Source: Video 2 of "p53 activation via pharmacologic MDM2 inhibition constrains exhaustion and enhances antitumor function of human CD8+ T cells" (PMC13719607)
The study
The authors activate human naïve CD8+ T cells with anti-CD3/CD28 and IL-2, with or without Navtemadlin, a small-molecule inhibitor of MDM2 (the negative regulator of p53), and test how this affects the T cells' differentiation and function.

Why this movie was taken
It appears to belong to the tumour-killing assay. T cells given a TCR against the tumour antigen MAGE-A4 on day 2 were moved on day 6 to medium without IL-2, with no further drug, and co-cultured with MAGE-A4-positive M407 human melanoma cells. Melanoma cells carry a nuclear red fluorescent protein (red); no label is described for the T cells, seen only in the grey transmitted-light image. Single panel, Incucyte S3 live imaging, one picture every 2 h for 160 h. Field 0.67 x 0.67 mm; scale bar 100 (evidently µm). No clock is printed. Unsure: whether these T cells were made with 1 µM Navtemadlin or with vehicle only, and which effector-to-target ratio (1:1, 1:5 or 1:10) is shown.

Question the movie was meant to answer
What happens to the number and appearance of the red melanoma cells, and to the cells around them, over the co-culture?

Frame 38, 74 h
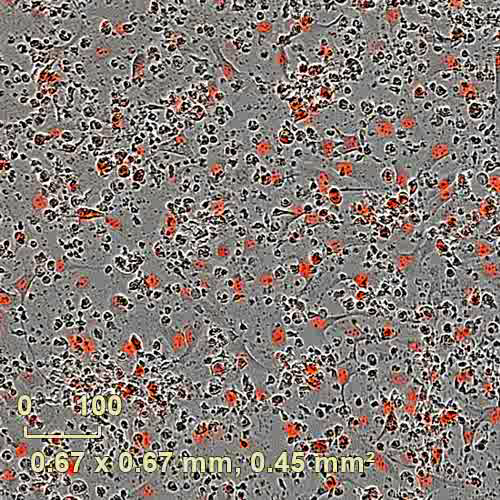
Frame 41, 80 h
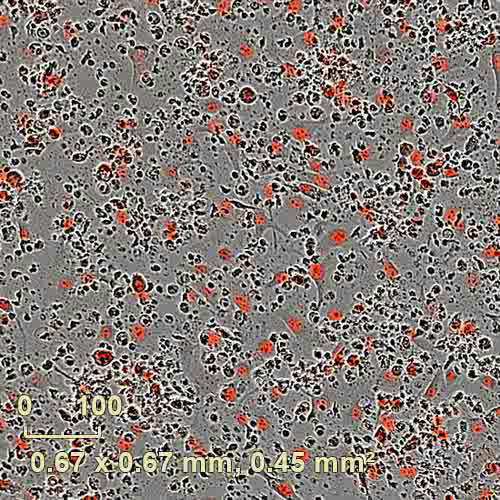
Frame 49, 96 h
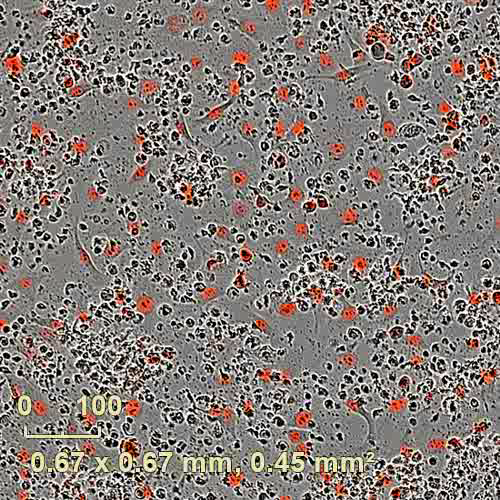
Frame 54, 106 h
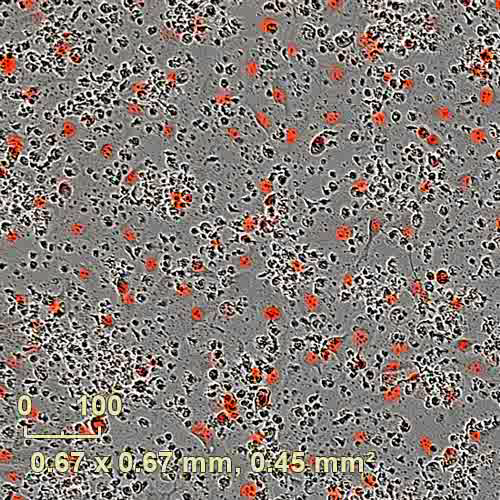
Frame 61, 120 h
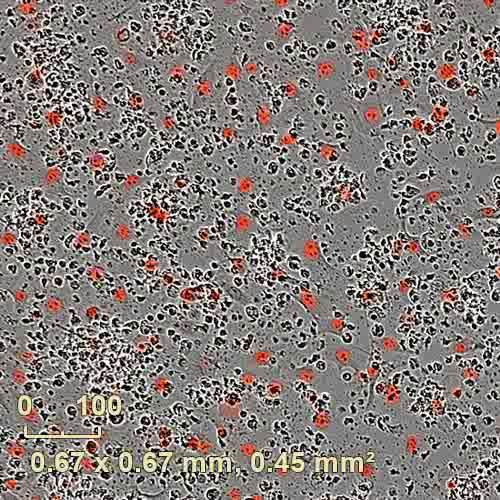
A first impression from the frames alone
A T-cell clump stays in place for about 65 h and outlives most of its fluorescent targets. Seen: from about 64 h a granular aggregate in the lower-left holds speckled melanoma reporter signal. By about 90 h it is mostly non-fluorescent, yet a dense aggregate remains in nearly the same place until about 132 h. Fluorescent targets nearby stay lightly contacted. Inference: the clump may be sustained by T-cell adhesion, retained antigen-bearing debris or chemokines rather than by a live target. It would then tie up effectors that could be killing elsewhere, which would help explain incomplete clearance despite abundant T cells. Activated T cells are known to form LFA-1/ICAM-1 clusters; a sink effect on killing is my hypothesis.

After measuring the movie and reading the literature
One T-cell clump stays after its red targets fade
In one T-cell/melanoma culture, a clump about 0.1 mm wide stayed at one spot for about 84 hours, including after the red tumour-cell signal in it had disappeared, but most T-cell-like cells were outside such clumps and nothing shows that clumping spares the surviving tumour cells.

No test that could show a mechanism can be run on this movie: T cells are unlabelled, there is no viability stain, and clumps were not dispersed. What follows is what is seen, in one field of one movie.

The clump is real. In the lower left, T-cell-like cells gather among red-speckled melanoma cells at 56-64 h and stay packed after the red has gone. Local density there remains in the field's top tenth for 42 consecutive pictures, about 84 h, ending at 138 h. Shuffled maps reach at most 8 pictures and Video1 at most 16; the method does find the clump when it is pasted into Video1, at 3 of 3 places, so crowding alone does not hide it. Strong red in the core falls from 7.6% at 72 h to zero at 96 h. Two corrections: the clump is compact only from about 82-94 h, and it does not end at 132 h but slides beneath the scale label and is still present at 160 h.

It is not typical. Of 12 dense sites, 2 last 78 h or more and 4 go from red-rich to red-poor. The other long-lived clump does not. I therefore no longer claim that dense clumps generally begin on killed targets. For this clump, live T cells gathering at a killing site and adhering to one another is the likeliest account, about even odds; a heap of dying cells or attachment to hidden melanoma cells remains possible.

The first reader's further step, that clumps tie up effectors and so explain incomplete clearance, is not supported. T-cell-like pixels in dense zones make up 11-17% of the total from 96 h, or 3-37% on average depending on the definition, so the majority are always outside. This measures where cells are, not what they can kill, and cannot finally exclude a sink. Surviving nuclei have background or slightly lower coverage at their rims (0.117 vs 0.147 at 126 h). Their number is level, 105 at 120 h and 106 at 160 h, for reasons not tested here.

Absence of long-lived clumps in Video1 is one movie against one, with unstated arms and ratios, and cannot be credited to Navtemadlin. The paper's text and supplement do not mention clumps; Figure 4, which shows this experiment, could not be opened. CD8 T-cell aggregation and swarming are known. What is left as new is a single long residence, a modest addition.

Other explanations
1. A heap of largely dead T cells and debris (~25%). For: granular look, no IL-2. Against: whole-cell-sized objects, texture rearranged every 2 h. No viability stain, so open.
2. Adhesion to a local patch of substrate or to hidden, reporter-low melanoma cells (~20%). For: fixed place for 84 h; faint pink inside at 96 h. Against: faint red down to 1.7%, later sliding. Phase images cannot see under the pile.
3. Chance or label artefact (<5%). Against: shuffles 8 frames, Video1 with the same label at most 4 frames at that site.
4. First reader's effector sink as a cause of incomplete clearance (~10%; a statement separate from 1-3). For: long residence, and a share of T-like pixels in dense zones that could be as high as 37% with the loosest definition. Against: with the default definition the share is 11-17% from 96 h; over 12 definitions the mean share is 3-37%, so in every one most T-like pixels lie outside. The decisive tests (exchange, dispersal) cannot be run.
5. Survivors persist for clump-independent reasons (resistance, arrested division, spent T cells). Red objects are 105 at 120 h and 106 at 160 h; mean size was 134 um2 at 40 h and 210-256 um2 from 120 h. Compatible, cause untested.

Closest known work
Nearest: PMC6143661 (opened, passages). Same: activated CD8 T cells form LFA-1/ICAM-1-dependent aggregates in vitro and in mouse melanoma, proposed to trap T cells. Differs: mouse; trapping away from lymph nodes, not from other targets; in the passages read, no continuous tracking of a clump.
PMC7669268 (opened, passages). Same: CTLs, including human and CAR T cells, swarm to engaged targets through CCL3/CCL4. Differs: 3D tumouroids, recruitment rather than residence after targets go.
PMC4979520 (opened, passages). Same: failure to leave a dead target lowers serial killing. Differs: single couples, drug-induced; untreated CTLs disengage.
PMC12779571 (abstract only): CD8 T-cell/tumour clusters from melanoma metastases; contain tumour cells or APCs.
Left as new: only the ~84 h residence of one clump, beyond red loss, in a 2D TCR-T/melanoma culture.

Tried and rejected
Against my reading: (a) across 12 dense sites, no consistent red enrichment at onset or loss at the end (1.11, 0.89, 0.81; 4 of 12); the second long-lived clump (389,25) has red/field 0.67 before, 0.14 at onset and 0.90 at the end, the opposite course. (b) The share of T-like pixels in dense zones depends on definition, 3-37%. 
Uninformative: 2 h texture matching (clump 0.28, open field 0.24, unrelated frames 0.24, nuclei control 0.64) cannot separate shuffling in place from exchange. 20 h nucleus tracking near vs far from clumps: survival was lower near in all 4 windows (0.11 vs 0.18, 0.20 vs 0.41, 0.08 vs 0.13, 0.47 vs 0.59), which is opposite to sheltering next to clumps, but the tracker loses most nuclei, n near = 10-18, so I do not use it. Red nuclei in the densest 20% of area: 15-21%, in the sparsest 20%: 19-26%, a weak depletion at most. Whole-frame registration failed. The segmented link before 94 h jumps beneath the label and was not used for onset.

